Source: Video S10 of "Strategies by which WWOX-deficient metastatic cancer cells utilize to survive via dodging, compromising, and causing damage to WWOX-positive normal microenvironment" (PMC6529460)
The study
The authors ask how cells lacking the proapoptotic tumour suppressor WWOX behave when they face cells that have it. Two populations are seeded in the two reservoirs of a culture insert, separated by a gap of about 500 µm. The insert is removed and the cells are filmed by time-lapse microscopy as they are free to migrate.

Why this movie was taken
It follows redox activity in a coculture of mouse embryonic fibroblasts (MEF), Wwox knockout on one side and wild type on the other. In the paper's other MEF cocultures the knockout cells are on the left and wild type on the right; this is probably also the layout here, but it is not stated for this file. Single panel, red fluorescence channel only; Video S9 is the merged-channel version. Red is Redox Sensor Red CC-1, a dye reporting redox activity. Propidium iodide, a marker of dying cells, was also used in this assay; whether it contributes to this channel is not stated. No clock or scale bar is visible in the frames supplied, and frame interval and total duration are not given.

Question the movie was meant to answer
Does the red redox signal change over time in either cell population, and if so where and when?

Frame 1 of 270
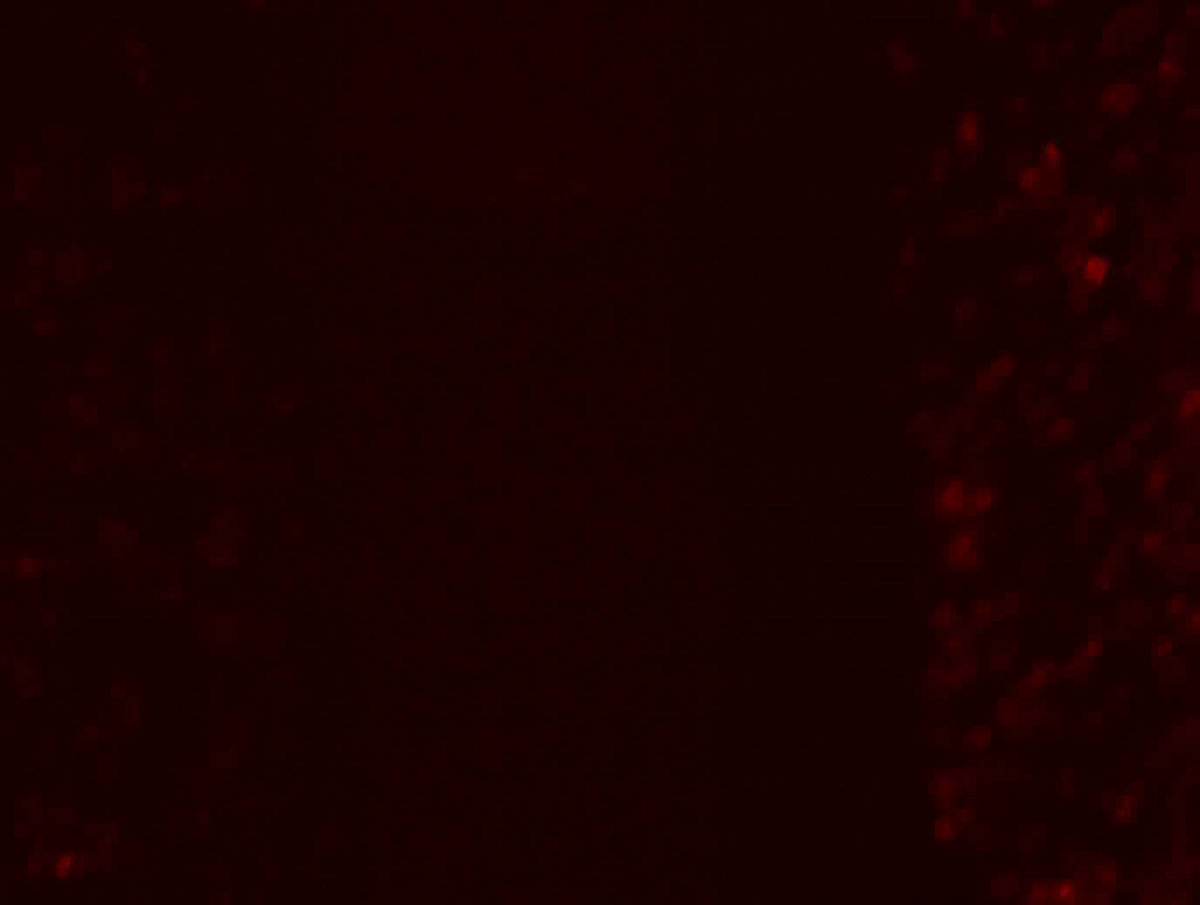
Two fibroblast populations face each other across the cell-free gap left by the culture insert: Wwox-knockout MEFs on one side, probably the left, and wild-type MEFs on the other. In the transmitted-light view of this field (Video S9) both sides hold populated layers; the right-hand cells are polygonal, like both populations in the paper's wild-type-only coculture (Video S11), and the left-hand cells are more elongated, which supports that layout. Fibroblasts with a free edge normally polarise, extend lamellipodia and crawl into open space. WWOX has WW domains that bind partner proteins and an oxidoreductase domain, and other work links it to stress signalling, metabolism and apoptosis. RedoxSensor CC-1 enters living cells in a weakly fluorescent form and fluoresces once oxidised, then collects in mitochondria or, depending on cytosolic redox state, lysosomes; organelles are not resolved here.

At the start redox signal is low overall. The right-hand cells, probably wild type, carry more: many discrete cells are labelled right up to a fairly sharp margin. The left-hand cells are faint, with few detectable, although they are not sparse. This could reflect genotype, dye loading or uneven illumination; in the same group's later study, uptake at time zero was called non-specific (PMC8211909). Transmitted light already shows compact, dark bodies in the right-hand sheet, so isolated bright objects could be dying cells, with or without propidium iodide, as well as oxidatively stressed ones. The change from this baseline will be more informative than the baseline itself.

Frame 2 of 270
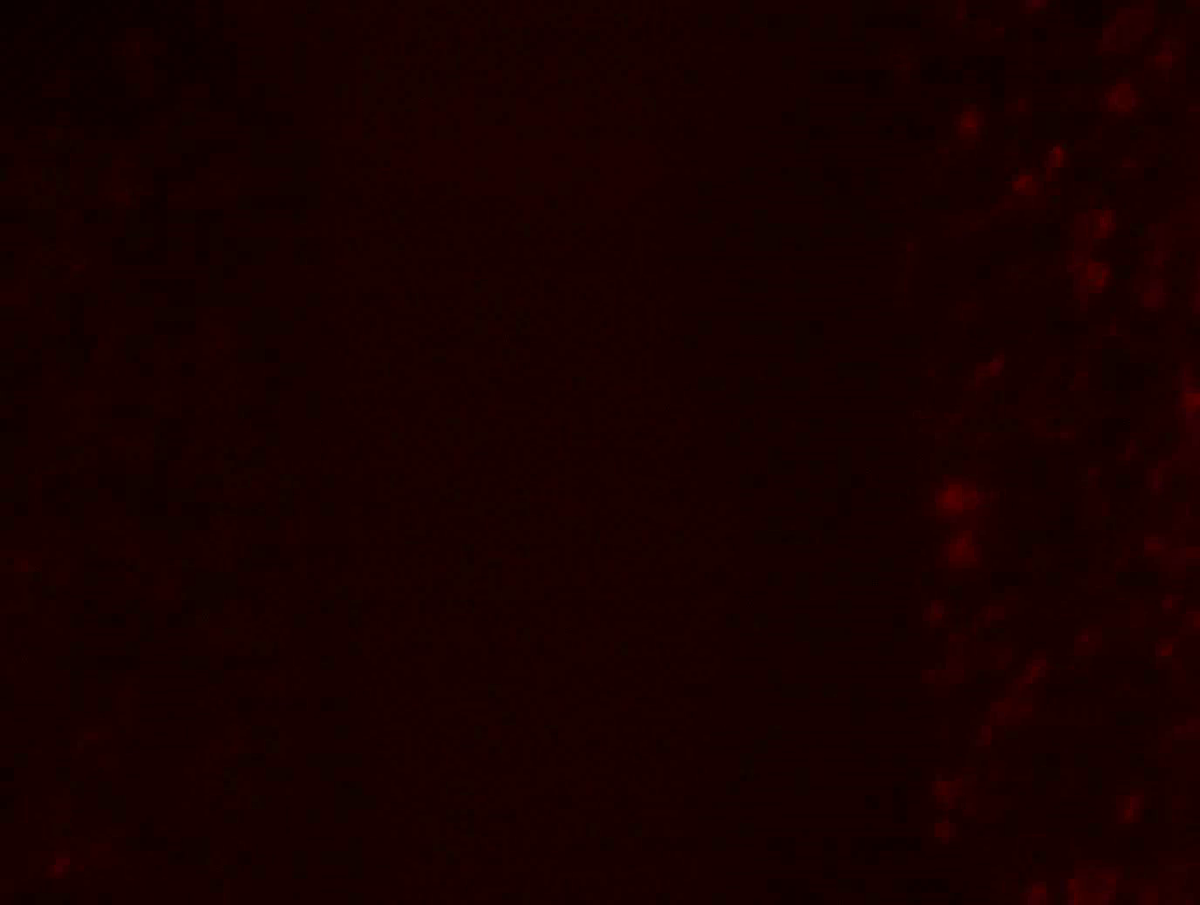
Neither population has visibly migrated or switched redox state over this single step. The brightest cells on the right, probably wild type, keep their places and their signal, including the pair at the margin, and the edge of the sheet has not advanced into the gap. That persistence suggests a stable difference between cells: these few hold more oxidised dye than their neighbours, through higher oxidant load, heavier dye uptake or, if propidium iodide contributes, loss of membrane integrity.

Many weakly labelled cells look fainter on both sides, most obviously among the probable knockout cells. I would not read this as a fall in oxidation. Oxidised CC-1 is not expected to revert readily, and such faint signals, fading together in both populations, are vulnerable to video compression or a small exposure change. The faint left-hand baseline is therefore less certain than the first frame suggested, while the stronger right-hand signal holds.

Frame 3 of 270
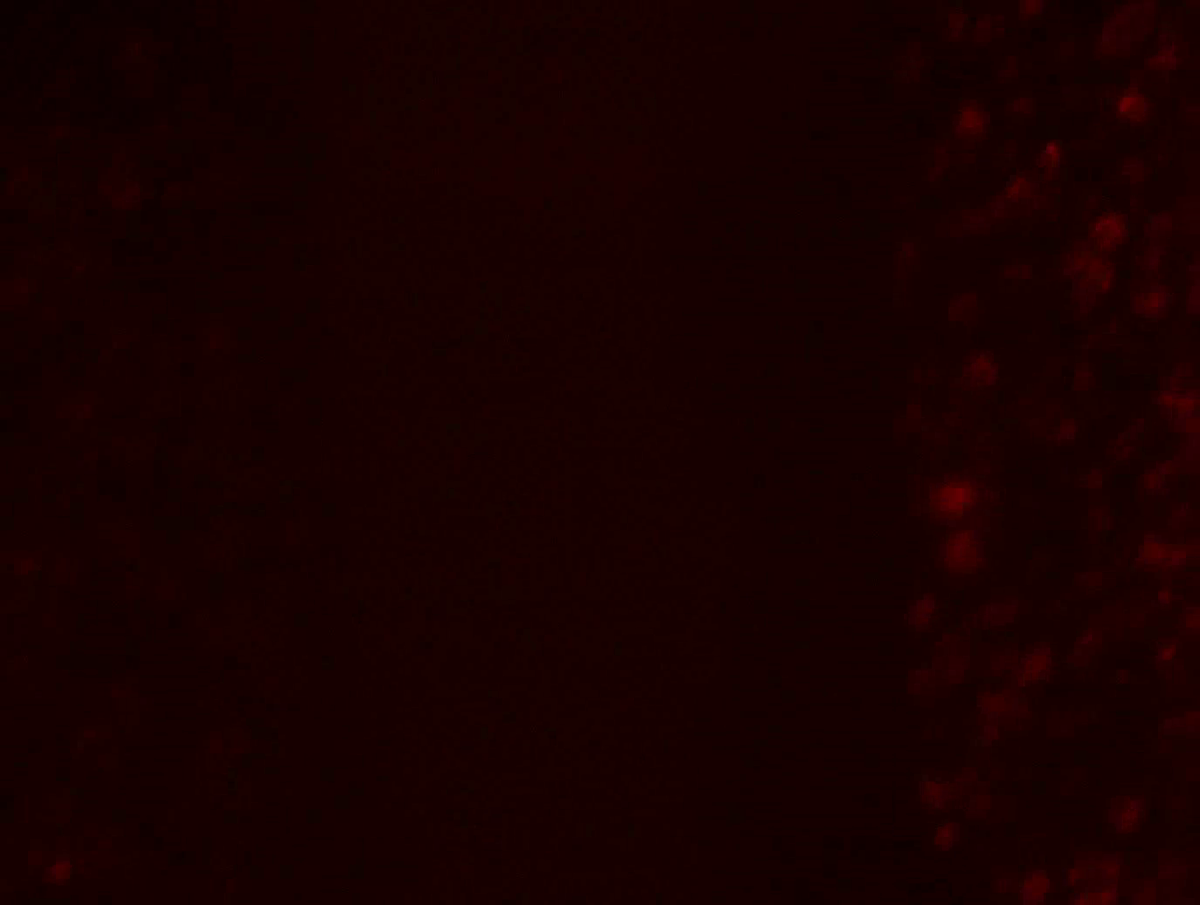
Neither population has convincingly changed its redox state or begun to close the gap. The probable wild-type cells look brighter and more distinct than one frame ago, but the bright pair at the margin and its neighbours are in the same places, and the sheet edge has not moved. Many weakly labelled cells re-emerge together across that sheet, and a few dim cells return among the probable knockouts. A fall and recovery shared by both sides fits unstable recording of weak signals better than cells reducing and re-oxidising their dye in concert. A small real gain from continuing CC-1 uptake and oxidation cannot be excluded, but would need to persist.

The return of those dim left-hand cells restores some confidence in the faint baseline I doubted last time. The right-hand sheet still carries more signal, and since the populations remain far apart, contact between them cannot explain that difference.

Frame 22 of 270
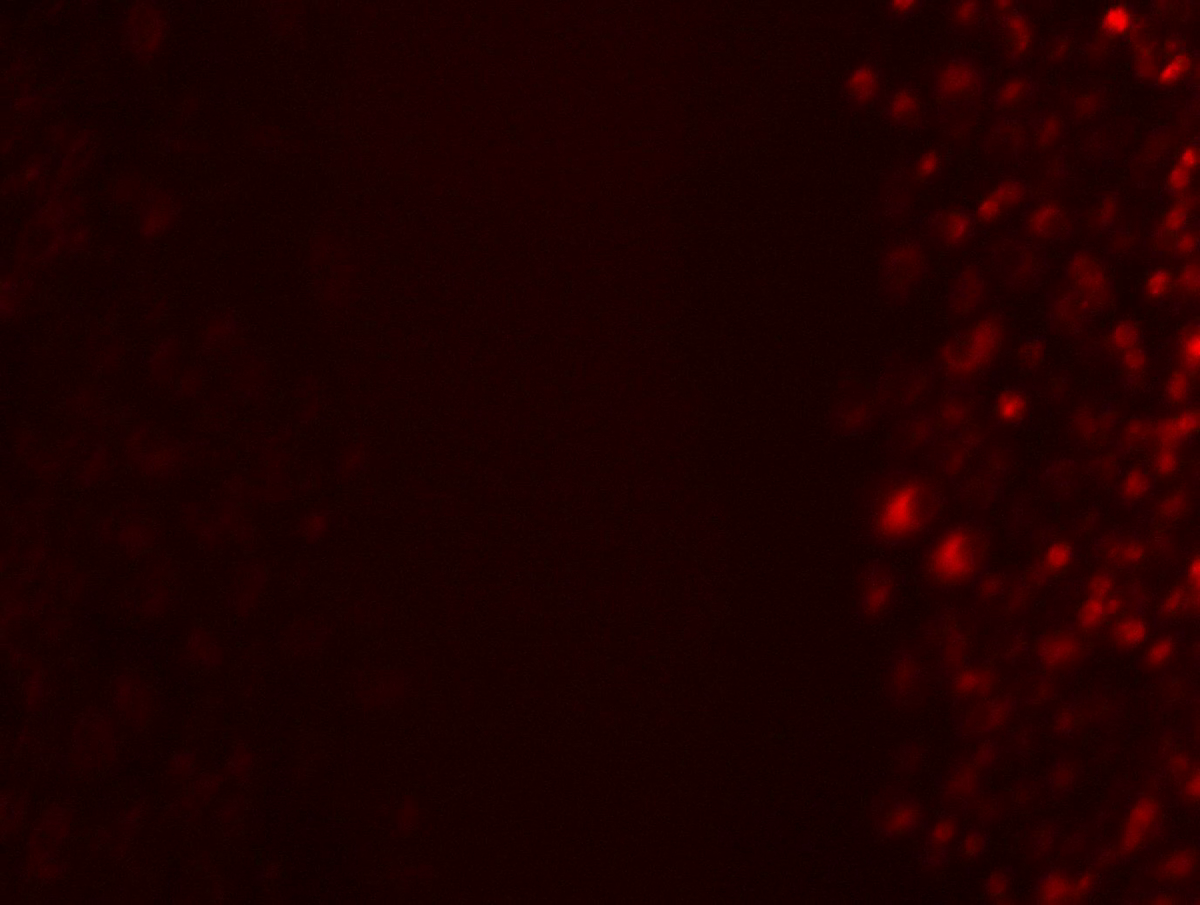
The probable wild-type cells are now accumulating fluorescent CC-1. Their sheet signal rises about fourfold above the empty gap, mostly in the first half of the interval, then more slowly. This is the persistence that note 2 required, so at least part of that early brightening was real. The probable knockout cells become easier to see but stay dim, so uniform exposure drift is unlikely to explain it all. Contact cannot be the trigger, as the gap is still wide. Dye loading is a serious alternative: in the paper's wild-type-only coculture (Video S12), one sheet also gains label over its first twenty or so frames while the opposite, already loaded sheet loses it, as if dye redistributes through the medium. Here too the empty gap lightens briefly and then darkens.

In the marginal pair and several neighbours, the label forms a crescent or ring around a darker centre. This suggests perinuclear mitochondria or lysosomes and argues against propidium iodide, which would fill the nucleus. The few compact bright objects deeper in the sheet match dark, shrunken bodies in transmitted light, so those are probably dying cells.

Both fronts have begun to migrate: the upper cell of the pair moves outward while its partner stays, and scattered faint knockout cells now lie farther into the gap.

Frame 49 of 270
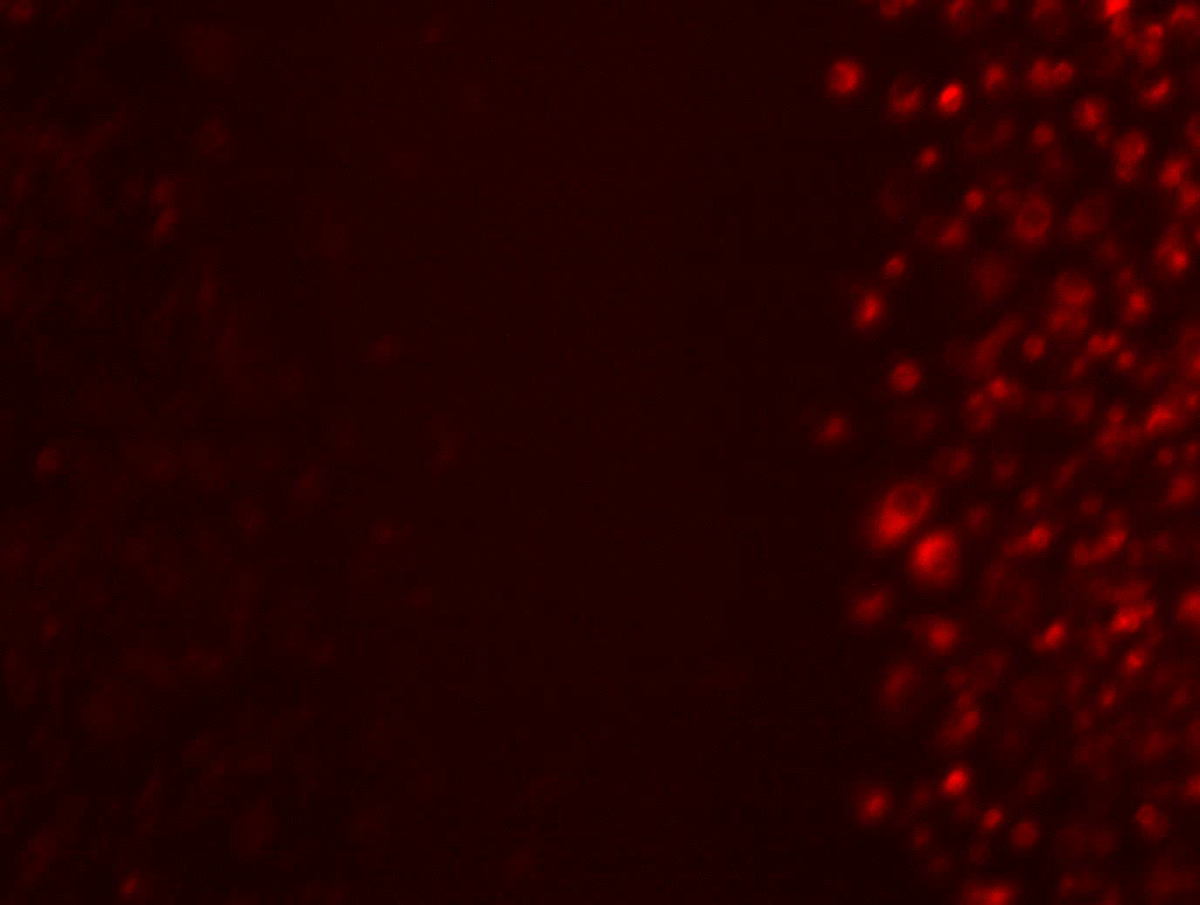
The probable wild-type cells keep accumulating fluorescent CC-1, but the gain is slower, about a third more across the interval, and uneven, with more cells becoming distinctly labelled. Late in the interval, two compact labelled objects become conspicuous at the margin above the bright pair. In transmitted light the upper one is a shrunken, dark body, probably a dying cell, whereas the lower is a spread, polarising cell that shifts outward; bright spots at this front are therefore not all living migrants. The cell-free gap lightens slightly too, so background probably contributes a little.

In the upper cell of the pair, label now encircles a clear dark nucleus, strengthening the case for cytoplasmic organelles over propidium iodide. This cell barely moves while its partner edges outward, so the front advances cell by cell.

The probable knockout cells remain dim, yet scattered individuals now lie farther into the gap. Transmitted light shows one long spindle cell most of the way across and almost unlabelled, so the dye under-reports how far this population has come, and migration alone does not drive the signal. None has yet visibly touched the opposite margin, so contact did not start the wild-type rise.

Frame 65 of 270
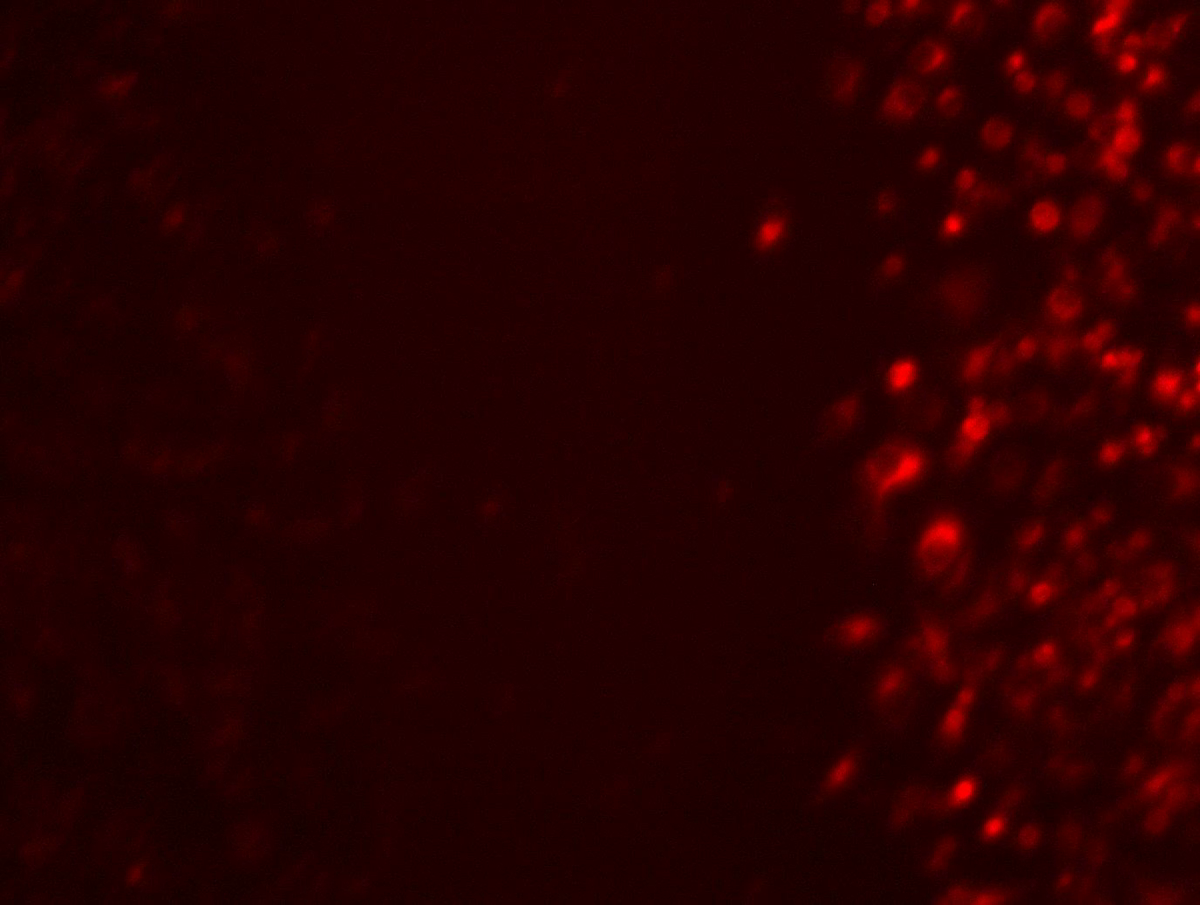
Individual fibroblasts on both sides are now breaking away and exploring the gap, while fluorescent CC-1 still rises cell by cell on the probable wild-type side. One bright cell detaches from that margin, crawls quickly into open space, then slows and turns along the front. It keeps its signal, whereas a rounded neighbour brightens markedly almost in place, so migration and redox rise are separable. That neighbour is already round and shrinks little, so further oxidation or uptake is probable. Two other margin cells dim as their profiles blur or spread.

The bright pair separates, and label shifts around each dark nucleus, probably as perinuclear organelles are repositioned while the cells change shape.

One faint, probable knockout cell crosses much of the gap without brightening. Transmitted light shows several more spindle-shaped and branched cells there, almost unlabelled, and by late in the interval the tip of one reaches a labelled cell on the lower margin. That margin cell does not obviously brighten, so neither proximity nor this first contact triggers a clear redox response. Most of the sheet-wide rise came earlier, while the cells were still apart.

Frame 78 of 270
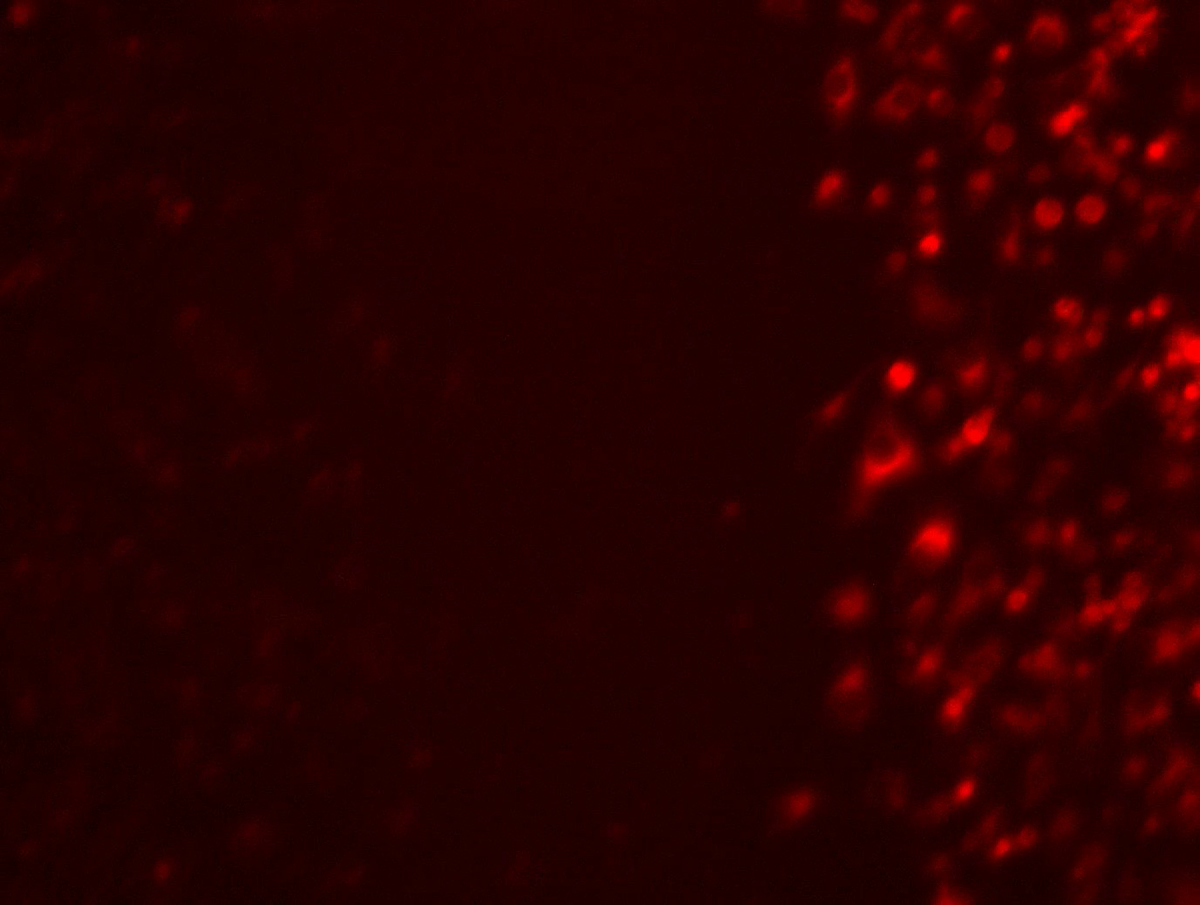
The probable wild-type front now explores and retreats as well as advances, while its overall redox signal levels off. The bright explorer climbs alongside the front, then reverses and rejoins the margin in the second half. Weak persistence or renewed contact with its own population could cause this; the movie cannot separate them. Lower down, another labelled cell moves out quickly, then slows.

A second faint cell, probably knockout, crosses much of the gap without brightening, and the opposing margin beside it shows no clear redox response. The earlier faint traveller moves along the front and becomes too weak to follow. Transmitted light shows such branched cells still spread and moving here, so weak label does not mean death.

Redox gains are local: an upper margin cell now shows a label ring around a dark nucleus. The bright clump gathering deep in the sheet corresponds to a knot of compact, dark bodies in transmitted light, probably dying cells and fragments drawn together, so overlap and condensation could add signal. One diffuse cell becomes a compact disc beside an already round neighbour; both are smooth spheres in transmitted light. This is probably mitotic rounding and concentrates existing dye. It is not yet a division, since both cells were present beforehand.

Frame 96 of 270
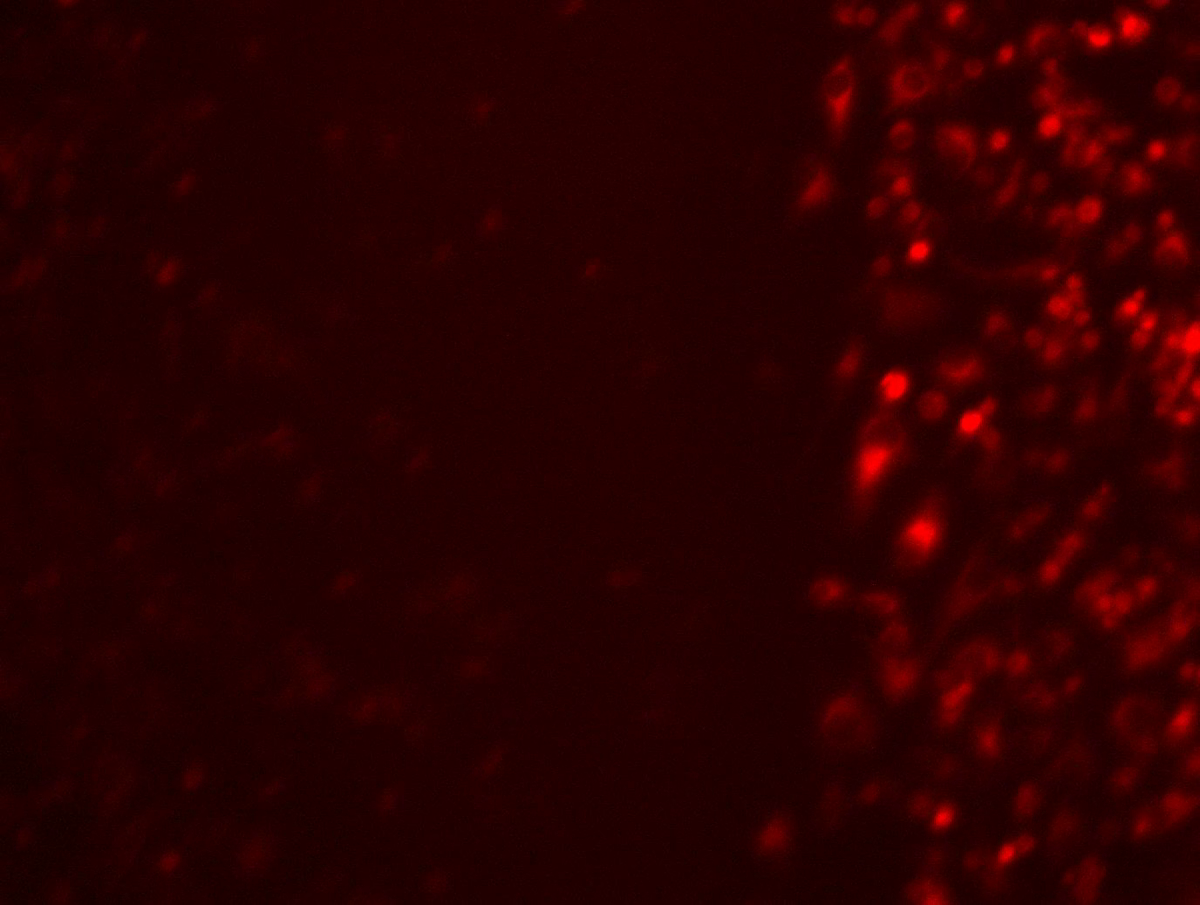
A probable wild-type cell low on the margin divides. It contracts into a compact, bright sphere late in the interval, clefts into two lobes, and ends as two bodies joined by a narrow bridge. Transmitted light shows a smooth round cell, then a furrow and two daughters, so the brightening was dye concentrated by mitotic rounding rather than new oxidation. Deeper in the sheet, one of the two smooth discs from the last interval also vanishes late and gives way to smaller, dimmer bodies, probably a second division.

The probable knockout fibroblasts are still exploring as individuals. The faint traveller nears the wild-type margin early on, then reverses and ends nearer mid-gap without clearly brightening. Random turning or repulsion could explain this. Transmitted light shows that others, nearly unlabelled, now touch labelled margin cells with long processes; those margin cells show no clear redox response.

Elsewhere the front moves cell by cell. The bright explorer withdraws into the margin, then re-emerges, so its earlier return was temporary. In the upper cell of the bright pair, label shifts from a crescent around the nucleus to one pole as the cell narrows, probably by organelle repositioning. Redistribution is clearer than any new sheet-wide oxidation.

